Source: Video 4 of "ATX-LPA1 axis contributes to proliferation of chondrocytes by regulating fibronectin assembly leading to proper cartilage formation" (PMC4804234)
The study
ATX is a secreted enzyme that makes the lipid mediator LPA from lysophosphatidylcholine; LPA1 is one of its receptors. The authors study this signalling in the cartilage of zebrafish and mice, and in primary chondrocytes isolated from the rib cages of newborn mice.

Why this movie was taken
It is one of four time-lapse movies of cultured chondrocytes. Here LPA1 +/- cells (the genotype used as control) are grown in medium with 10% fetal calf serum, which itself contains ATX and its substrate, plus the ATX inhibitor ONO-8430506 (10 µM). The companion movies show untreated LPA1 +/- cells, LPA1 -/- cells, and LPA1 +/- cells with an LPA1 antagonist. Single panel, phase contrast, 20x objective, no fluorescent marker. The movie covers 48 h and was reduced to 1.5 frames per hour (about 40 min between frames). No clock or scale bar is visible in the first and last frames.

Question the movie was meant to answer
How do the chondrocytes behave over two days with ATX inhibited, in their division, size, shape and survival?

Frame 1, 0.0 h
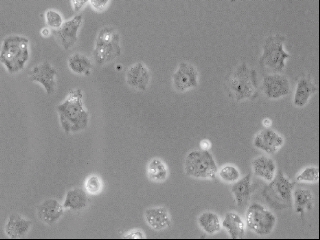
These are rib-cage chondrocytes from newborn mice, the cells that build cartilage by dividing and secreting a matrix rich in collagen II and aggrecan. Plated on a dish, they must attach through integrins, spread by actin assembly and re-enter the cycle. Serum supplies ATX, which cleaves lysophosphatidylcholine to LPA. In other cells, LPA1 couples through Gi, Gq and G12/13 to proliferation, calcium and Rho-driven contractility. These LPA1 +/- cells still have one receptor allele, but ONO-8430506 should cut LPA production. LPA already present in the serum or acting through other LPA receptors could remain, so the test is whether blocking new synthesis alters division, size, shape and survival.

At the start, the cells are sparse, about thirty, mostly single or in small groups with ample free surface, so crowding should not limit division. Most have attached and spread into thin, low-contrast polygons, a few with pointed or concave edges where they probably pull on adhesions. Others remain compact with bright phase halos, meaning thicker, less spread bodies; the roundest could be poorly attached, dying or entering mitosis, which one frame cannot settle. Several carry refractile granules, probably lipid droplets or vacuoles. Small bright spheres beside some cells may be dead-cell remnants. No division is evident yet.

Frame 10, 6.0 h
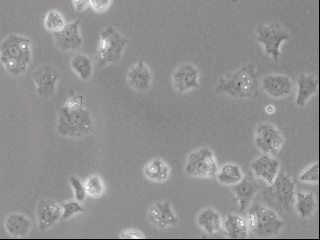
One chondrocyte has completed division, so the inhibitor does not block cell-cycle completion outright, although this cell may have been committed before treatment. In the lower-left group, the polygonal cell touching the bright round one lengthens by 2.0 h, appears as two compact halves at 2.7 h, then separates into two small daughters that flatten by 6 h. Rounding and furrowing probably fell largely between frames. The bright round neighbour stays rounded throughout, too long for a normal mitosis, so poor attachment or arrest is likelier.

Elsewhere, cells mostly reshape in place. Some compact cells gain corners as they spread, while the upper-right cell pulls into a star with concave edges and leaves its neighbour. Actomyosin tension evidently persists, perhaps through residual LPA or integrin signalling to Rho. One sphere moves from a large cell's edge to within its outline, possibly engulfed debris or simply overlap. Granule brightness varies with focus, so it says little about vacuoles. No attached cell clearly dies.

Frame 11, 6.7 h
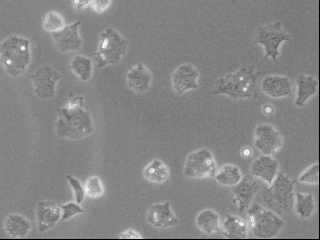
The chondrocytes mostly hold their adhesions and shapes over these 40 minutes. No attached cell rounds up, divides or clearly dies. The clearest continuing change is in the two recent daughters: the upper one stretches into a thin, curved crescent beside the rounded cell, while the lower one keeps its pointed, triangular form. They are probably re-forming adhesions and pulling against them with actomyosin as they respread after division, which fits contractility persisting with ATX inhibited. The star-shaped cell also keeps its concave edges, so its tension looks sustained.

A small refractile sphere appears in the gap beside the right-hand cluster. The adjacent cells stay intact and of similar size, so it probably drifted in and settled as a dead-cell remnant or debris; a fragment shed between frames is less likely but possible. It is not evidence of a local death. Sharper cell edges and brighter granules reflect a focus shift, not better spreading or more vacuoles.

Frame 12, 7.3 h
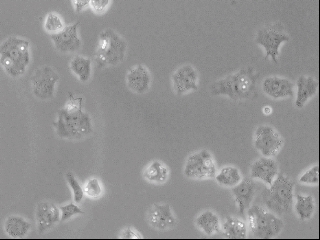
The chondrocytes stay attached and largely unchanged over these 40 minutes, with no new division, rounding-up or death, so ATX inhibition has no visible acute effect on adhesion here. The star-shaped cell keeps its concave edges, and the two daughters remain small, one a slim crescent and the other triangular. Their respreading is therefore slow, and the rounded cell beside them still neither divides nor flattens.

The refractile sphere that appeared beside the right-hand cluster has gone, while the cells around it are intact and no fragments remain. It was probably floating debris or a loose dead cell passing through, so my earlier suggestion that it had settled looks wrong.

In the broad, thin cell of the upper right, the refractile granules draw slightly closer together, possibly through motor-driven transport toward the cell centre, though the shift is small. Softer corners and clearer nucleoli elsewhere fit a change of focus rather than lost tension.

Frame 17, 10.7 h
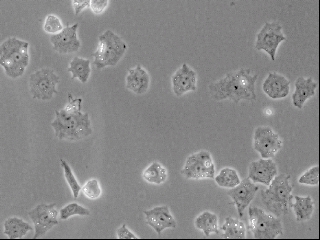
The two daughters are polarising rather than simply flattening. The upper one straightens from a crescent into a long spindle: its lower end meets its sister around 8.0-8.7 h, they part by 9.3 h, and its far tip then extends away and tapers. The lower daughter stays against its granular neighbour, with a narrow cleft between them that does not widen, while its free side tapers and it becomes a wedge. Actin-driven protrusion at one end and actomyosin pulling at the other would explain this, so both probably still operate with ATX inhibited.

Other chondrocytes also keep spreading. The granular cell near the bottom centre turns from rounded to a cornered polygon, and the bright cell at the lower edge flattens and loses much of its halo. The star-shaped cell fills in one concave side, so its adhesions are turning over. Sharper focus exaggerates corners and probably produces the dark spots appearing in many cells.

Most cells barely migrate, none divides or clearly dies, and the daughters' rounded neighbour still has not spread.

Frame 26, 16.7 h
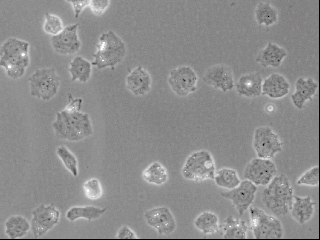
Chondrocytes continue to divide with ATX inhibited: two more complete cytokinesis, making three divisions among roughly thirty cells. The star-shaped cell, flat at the start of this interval, is a bright figure-eight by 11.3 h, so it rounded and furrowed within about 40 minutes. Its daughters are already flat but joined at a narrow neck at 12.0 h, part by 13.3 h, crawl apart and respread as small polygons. The broad, thin cell is still flat at 14.0 h but is two compact halves at 14.7 h, just as fast. One daughter inherits the bright granule pair and meets its neighbour by 15.3 h; the other spreads a thin edge away from it. Spindle assembly and the Rho-dependent contractile ring therefore still work. In a human epithelial line, S plus G2 averages about 14 hours (PMC5077699), so these cells had probably entered S phase before or soon after filming began; new G1 exit remains untested.

The older daughters separate further, the spindle shortening and widening. Several nondividing cells lose corners, perhaps from relaxed tension, though softer focus contributes. No attached cell clearly dies.

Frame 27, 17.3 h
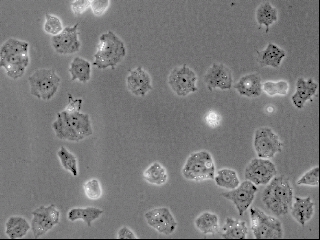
A fourth chondrocyte is dividing with ATX inhibited. In the right-hand row, the cell touching the one with the bright granule was still broad at 16.7 h, though smooth-edged as if releasing adhesions. It is now a bright, narrower dumbbell with a shallow waist, so rounding, chromosome segregation and the start of furrowing probably fit within about 40 minutes. The contractile ring is evidently closing, but the daughters have not separated. At nearly 17 h, this cell could have entered S phase under the inhibitor, though G1 exit is not proven.

At the top edge, the pointed cell pulls in its tail and rounds up, which could be mitotic entry or loss of adhesion. The older wedge-shaped daughter shortens one tip and extends a new process, so its polarity is still labile.

A bright, knobbly sphere appears in open space. No attached cell is missing, so it is probably a dying or dead cell that drifted in, not a local death. Darker spots in many cells reflect focus.

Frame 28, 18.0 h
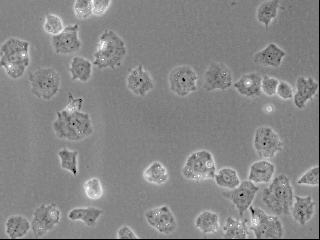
The fourth division completes as a fifth chondrocyte enters mitosis, so the cell cycle keeps running with ATX inhibited. In the right-hand row, the dumbbell has become two compact daughters meeting at a narrow interface. Their halos are already weaker, so they are flattening and probably rebuilding adhesions; the contractile ring closed within about 40 minutes, although a thin midbody bridge could persist.

In the cluster below, one chondrocyte pulls in its edges, loses contact with the cell above and shows a dark central bar, most likely chromosomes aligned at metaphase. Its spindle should lie across that bar, predicting daughters toward the upper and lower sides. It has thickened only modestly and keeps corners, so it probably retains some adhesions.

The older daughter above the persistently rounded cell broadens at its upper end, while its sister shortens its forked process. The knobbly sphere has gone, supporting loose drift rather than local death.

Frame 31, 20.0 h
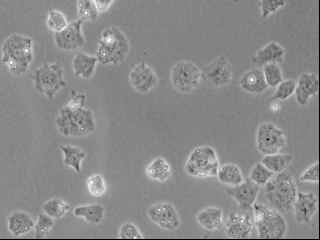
Mitosis continues with ATX inhibited: the fifth division completes and a sixth follows, so six of about thirty starting chondrocytes have divided. The metaphase cell in the right-hand cluster splits into upper and lower daughters by 18.7 h, as its chromosome bar predicted. Both lose their halos by 19.3 h, and the upper one spreads sideways beneath its neighbour, so adhesions recover quickly.

In the lower-left corner, the granular cell smooths its edges by 18.7 h, probably releasing adhesions, and is two separate, pointed daughters by 19.3 h. Most bright granules end up in one, probably because they were clustered. If S plus G2 takes about 14 h, as in a human epithelial line (PMC5077699), this cell probably left G1 some hours into filming, suggesting that new ATX-made LPA is not strictly required. Whether division is slowed needs the untreated movie.

The fourth division's daughters also respread: one presses against the cell above, while the other elongates toward its right-hand neighbour. The top-edge cell that had rounded up flattens and spreads into view, reaching the cell beneath it, with no extra daughter visible; its rounding was probably adhesion loss, though part of it lies outside the field. The persistently rounded cell stays rounded, and no attached cell clearly dies.

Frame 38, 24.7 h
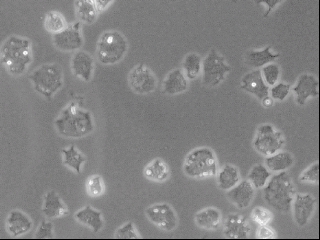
Division continues with ATX inhibited: a seventh chondrocyte divides and an eighth is at late cytokinesis. The broad, flat cell in the middle of the upper row is thick and bright by 20.7 h, with two dark bars that are probably separating chromosome sets. Its daughters are distinct by 21.3 h and flat by 22.7 h, so mitosis is brief and adhesion recovers quickly. At the lower edge, the large granular cell is still broad at 24.0 h but is two bright halves at 24.7 h. So late a division makes G1 exit under the inhibitor likelier, unless cycles are unusually slow.

The cell with the bright granule stretches into a wedge whose tip reaches a refractile sphere by about 23 h. The sphere stays there, so this probable dead-cell remnant has attached rather than drifted past; engulfment is not evident.

Near the upper left, the large granular cell still has a spiky edge at 24.0 h but a smooth, rounded outline at 24.7 h. Softer focus contributes, but it has also let go of the small cell beside it, so it is probably releasing adhesions, perhaps to enter mitosis. The small cell keeps its pointed tip and stays spread. No attached cell clearly dies.

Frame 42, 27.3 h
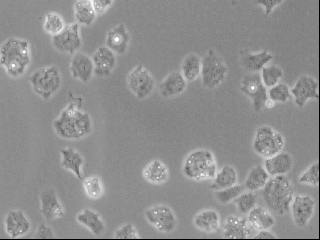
Chondrocytes keep dividing with ATX inhibited. The eighth division finishes and two more follow, so ten of about thirty starting cells have divided. In the right-hand cluster, a cell still broad at 24.7 h is two low-contrast halves across a bright cleft at 25.3 h; it either rounded and furrowed within 40 minutes or rounded only modestly. By 26.0 h one daughter lies stretched beneath its neighbour, while the other stays compact. The large, smooth-edged granular cell near the upper left divides in the same interval. One daughter keeps the brightest granule, and the other meets the adjacent cell by 26.0 h; both regain corners, so adhesion and contractility recover within about two hours. Divisions this late strengthen the case for G1 exit without new ATX-made LPA, though serum growth factors or residual LPA could drive it.

The upper of the oldest daughters extends a tail that reaches the persistently rounded cell, which still does not spread. No attached cell clearly dies; the dimmer granules largely reflect focus.

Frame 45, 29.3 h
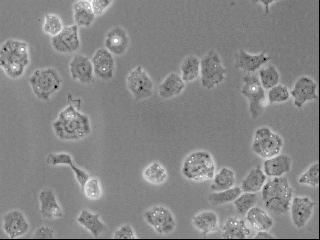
A chondrocyte born under ATX inhibition has now divided itself, the first second-generation division and the eleventh overall. The upper of the two oldest daughters, born around 2.7 h, is spread at 27.3 h, then a bright figure-eight at 28.0 h, so it rounded and furrowed within about 40 minutes. Its cycle therefore took about 25 h and included the whole of G1, which settles my earlier doubt: G1 exit occurs with the inhibitor present, though serum growth factors or residual LPA could drive it.

The cell divides along its former long axis. In other cells, retraction fibres left on the substrate orient the spindle, and probably do so here. By 28.7 h both daughters are flat, and the lower one regains its mother's contact with the rounded cell. At 29.3 h they crawl apart but remain linked by a thin neck, so abscission is probably incomplete. The rounded neighbour still does not spread, and no attached cell clearly dies.

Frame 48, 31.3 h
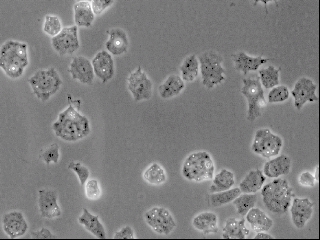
Division continues with ATX inhibited: a twelfth chondrocyte, at the right-hand edge, reaches cytokinesis. It is still a flat, pointed triangle at 30.0 h; by 30.7 h its halo brightens and its outline smooths, so it is probably releasing adhesions and rounding into mitosis. At 31.3 h a bright, compact half faces a second one across a narrow waist, the contractile ring having closed within about 40 minutes. The second half is cut off by the field edge, so full separation cannot be judged.

The second-generation daughters break their neck by 30.0 h. The upper one loses its elongated form and contracts into a small, spiky cell by 30.7 h, probably as tension in the bridge is released and its trailing adhesions detach. Its sister stays polarised beside the rounded cell, later extending a tip away from it. Both are small, having shared one mother's volume.

The rounded cell still does not spread, and no attached cell clearly dies. The dark spots sharpening across many cells at once mostly suggest a focus change.

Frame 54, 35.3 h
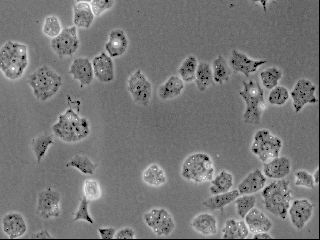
Two more chondrocytes divide with ATX inhibited, making fourteen divisions, and the twelfth pair respreads. The spindle-shaped cell below the rounded one, the other oldest daughter born at 2.7 h, shortens by 32.7 h and is two bright spheres at 33.3 h. By 34.0 h its daughters are flat but linked by a thin bridge, which is gone by 35.3 h, so adhesion returns well before the daughters part. In the upper row, the broad cell smooths and compacts by 34.7 h and is two separate, cornered daughters by 35.3 h, with much less rounding seen. This cell too was born under the inhibitor, as the granule-poor daughter of the 14.7 h division. Three complete cycles are now visible, of about 25, 31 and 21 h, so cells repeatedly pass through G1 with the drug present but are not synchronous, even between sisters.

The daughters of the 28.0 h division crawl apart and stay elongated, one releasing the rounded cell by 32.7 h. This motile, spindly lineage contrasts with its near-stationary polygonal neighbours; it may be dedifferentiating or a contaminating fibroblast. The rounded cell still does not spread, and no attached cell clearly dies.

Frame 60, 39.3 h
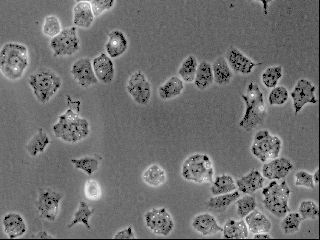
A fifteenth chondrocyte divides with ATX inhibited, late enough to show that cycling continues through the second day. At the lower right of the right-hand cluster, the cell loses its corners and becomes a smooth, pale oval by 37.3 h, probably releasing adhesions. By 38.0 h it is two distinct daughters, so chromosome segregation and furrowing fit mostly within about 40 minutes. By 39.3 h both are flatter and cornered, with adjoining edges, so adhesion and tension recover within about an hour.

The cell below the persistently rounded one withdraws its tip by about 37.3 h and becomes a small star, detaching at one end and anchoring at several. Its sister from the 33.3 h division crawls out across the lower edge by 36.7 h, so this lineage moves almost as soon as its daughters part. The wedge-shaped cell spreads a thin sheet past its attached sphere, which now lies within its outline; engulfment is possible, but overlap would look similar.

The rounded cell still does not spread, and no attached cell clearly dies.

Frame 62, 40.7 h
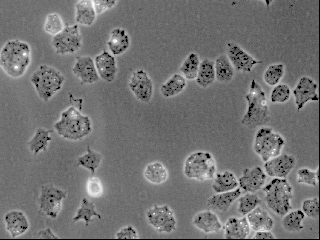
The chondrocytes spend this interval remodelling adhesions rather than dividing: no new mitosis appears, so the count stays at fifteen, and a gap this short does not show that cycling has slowed.

The spindly cell above the persistently rounded one reorients. Its lower tip reaches the rounded cell by 40.0 h, then by 40.7 h its sideways tip has withdrawn and a new one points upward, turning a wedge into a small star. New protrusion and rear detachment therefore continue with ATX inhibited.

The wedge-shaped cell fans out a thin sheet toward the granular neighbour below as its pointed lower corner flattens, probably through branched-actin protrusion. Its sphere stays near the side margin, so engulfment remains unproven.

The large granular cell left of the right-hand cluster draws in its pointed edge and becomes smoother, which could be early mitotic rounding or simple retraction. The fifteenth division's left daughter broadens, continuing to respread. No attached cell clearly dies.

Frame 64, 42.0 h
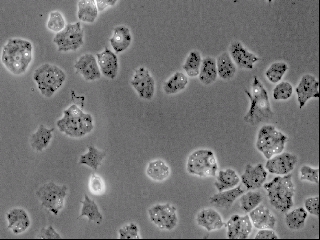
No chondrocyte divides over these 80 minutes, so the count stays at fifteen, and the main activity is again remodelling of adhesions. The wedge-shaped cell pulls its left flank into a deep curve by 41.3 h, leaving a thin process anchored there while its lower sheet stays spread. Actomyosin is probably drawing the edge in between fixed adhesions, so contractility persists with ATX inhibited. Its attached sphere moves from the side margin toward the cell's midline and becomes more diffuse. This favours the cell handling it, by engulfment or by rearward actin flow carrying it across the upper surface, over simple overlap.

The spindly cell below the persistently rounded one turns from a star into a triangle by 41.3 h, then narrows by 42.0 h as it withdraws a tip, so its adhesions turn over within about 40 minutes.

The large granular cell left of the right-hand cluster stays broad and undivided, which weakens my mitotic-rounding suggestion. The rounded cell still does not spread, and no attached cell clearly dies.

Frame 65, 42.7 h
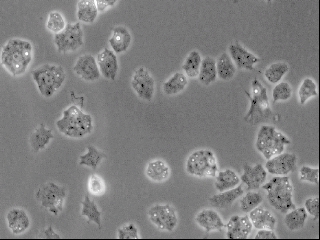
The right-edge chondrocyte contracts sharply while its neighbours mostly hold their ground, and no cell divides, so the count stays at fifteen. This cell pulls in its upper and outer margins and becomes smaller, smoother-edged and more strongly haloed, keeping only a lower tip and a point toward the field edge. It has probably released some adhesions while actomyosin drew the body in. That could be early mitotic rounding or ordinary retraction, and the remaining corners leave both open.

Other cells remodel more gently with ATX inhibited. The small round cell beside the wedge-shaped one grows a short pointed process, and the spindly cell below the persistently rounded one extends its lower tip, so protrusion continues. The wedge-shaped cell keeps its curved flank and thin sheet, with the sphere still over its body; engulfment remains unproven. A small refractile particle newly beside the sheet is probably debris.

The fading dark spots across many cells reflect focus. The rounded cell still does not spread, and no attached cell clearly dies.

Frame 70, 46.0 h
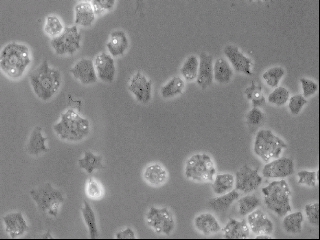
Two more chondrocytes divide, bringing the count to seventeen, so cycling continues to the end of the second day with ATX inhibited. The right-edge cell's contraction was mitotic: by 43.3 h it is two small daughters, still cornered, which then spread and separate.

The wedge-shaped cell keeps its thin sheet until 44.7 h, then by 45.3 h pulls it into a narrow, haloed body with a dark tail, releasing adhesions as it enters division. By 46.0 h it is two bodies, a spiky upper daughter and a compact lower one, possibly still bridged. This cell was born at 14.7 h, so its cycle took about 31 h, including G1, against about 21 h for its sister; sister cells again differ by hours. Its sphere moves inward beside the cell's own granule as the body contracts, so it is firmly attached or engulfed. Only one bright spot is distinct afterwards, in the upper daughter, so the two may be superposed or one may have been lost.

The spindly cell below the rounded one elongates, so polarisation persists. The rounded cell remains unspread, and no attached cell clearly dies.

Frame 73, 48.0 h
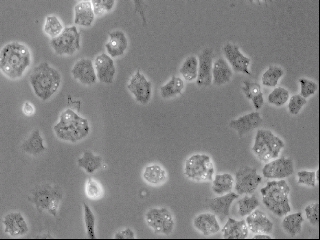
The seventeenth pair finishes separating and respreads, with no new division. By 46.7 h the lower daughter has changed from a compact disc into a thin, lopsided sheet. It then extends away from its sister as a broad wedge, leaving a clear gap, so any bridge has probably broken. Actin-driven protrusion and new adhesion therefore recover within about 40 minutes with ATX inhibited. The upper daughter keeps the single bright spot, which could be the inherited granule, the sphere or both, and stays smaller and more drawn in, with a dark lower tail.

A refractile, compact body appears in the gap on the left by 46.7 h and stays put. No attached neighbour is missing, so it is probably a loose, possibly dead, cell that settled. At the top edge, a cell outside the field extends a slender process into view.

After 48 h, about 33 cells have become about 48 in view, and two daughters have crawled mostly or wholly out of the field, which matches seventeen divisions with no death of an attached cell. Most are attached and polygonal. Division, spreading and survival thus persist under the inhibitor; only the companion movies can show whether they are slowed or altered.

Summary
Cultured chondrocytes anchor through adhesions, pull with actomyosin and, when they cycle, loosen those adhesions, divide and respread. Serum ATX makes LPA, which in other cells acts through LPA1 to drive Rho contractility and proliferation; ONO-8430506 should block new LPA production, since it inhibits plasma ATX at about 5-12 nM (PMC3991570) and is used here at 10 µM. Under the inhibitor, about 33 cells became about 48 in view, and two daughters crawled largely out of the field. I counted seventeen divisions, by successive 12 h periods two, five, seven and three. Rounding and furrowing usually fitted within about 40 minutes, and daughters flattened within one or two hours. Four cells born under the drug divided again, after about 25 and 31 h for one pair of sisters and about 21 and 31 h for another. G1 exit therefore occurs with the drug present, perhaps through serum growth factors or residual LPA. Most polygonal cells barely migrated, while one spindly lineage crawled and repeatedly reshaped. No attached cell clearly died.

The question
The movie answers this partly. With ATX inhibited, chondrocytes still divide: by lineage, thirteen of about 33 founders did so, and about 60% did not. Cytokinesis shows at 11.3, 14.7, 17.3-20.7, 24.7-25.3, 28.0, 31.3, 33.3 and 43.3 h, among others. Undivided cells mostly keep their size and polygonal shape between 0 and 48 h, daughters stay smaller, and attached cells survive. Loose refractile spheres could be dead cells, but no local death produced them visibly. In the untreated movie, one field goes from about 36 to about 61 cells, and the area cells cover rises from about 40% to 65%, against 39% to 50% here. That fits slower multiplication and less spreading with the drug, but these are rough values from single fields and edge cells come and go, so it is a hint rather than a result. Inhibition itself was not measured here.

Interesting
First, founders split into cycling and non-cycling cells. The large granular cell at the left edge and many others never divide in 48 h. They could be quiescent, more mature or more dependent on LPA. I am confident of the behaviour, not the cause. EdU or a FUCCI reporter, with collagen X staining and added LPA, would test this.

Second, the oldest daughters and their offspring stay spindly and motile, unlike polygonal neighbours. Slender cells are also present in the untreated and LPA1 -/- movies, so the form does not need the inhibitor. They may be dedifferentiating chondrocytes or a contaminating fibroblast clone; confidence in the contrast is high, in identity low. Staining for Sox9, collagen II and collagen I after tracking, or Col2-Cre lineage labelling, would decide.

Third, some cells seem to divide with little rounding, keeping corners at apparent metaphase (18.0 h) or as new daughters (35.3, 43.3 h). Lower Rho-driven cortical tension could explain it, but so could sparse sampling. Confidence is low. Imaging every two minutes with a RhoA biosensor, with and without inhibitor or LPA, would test it.

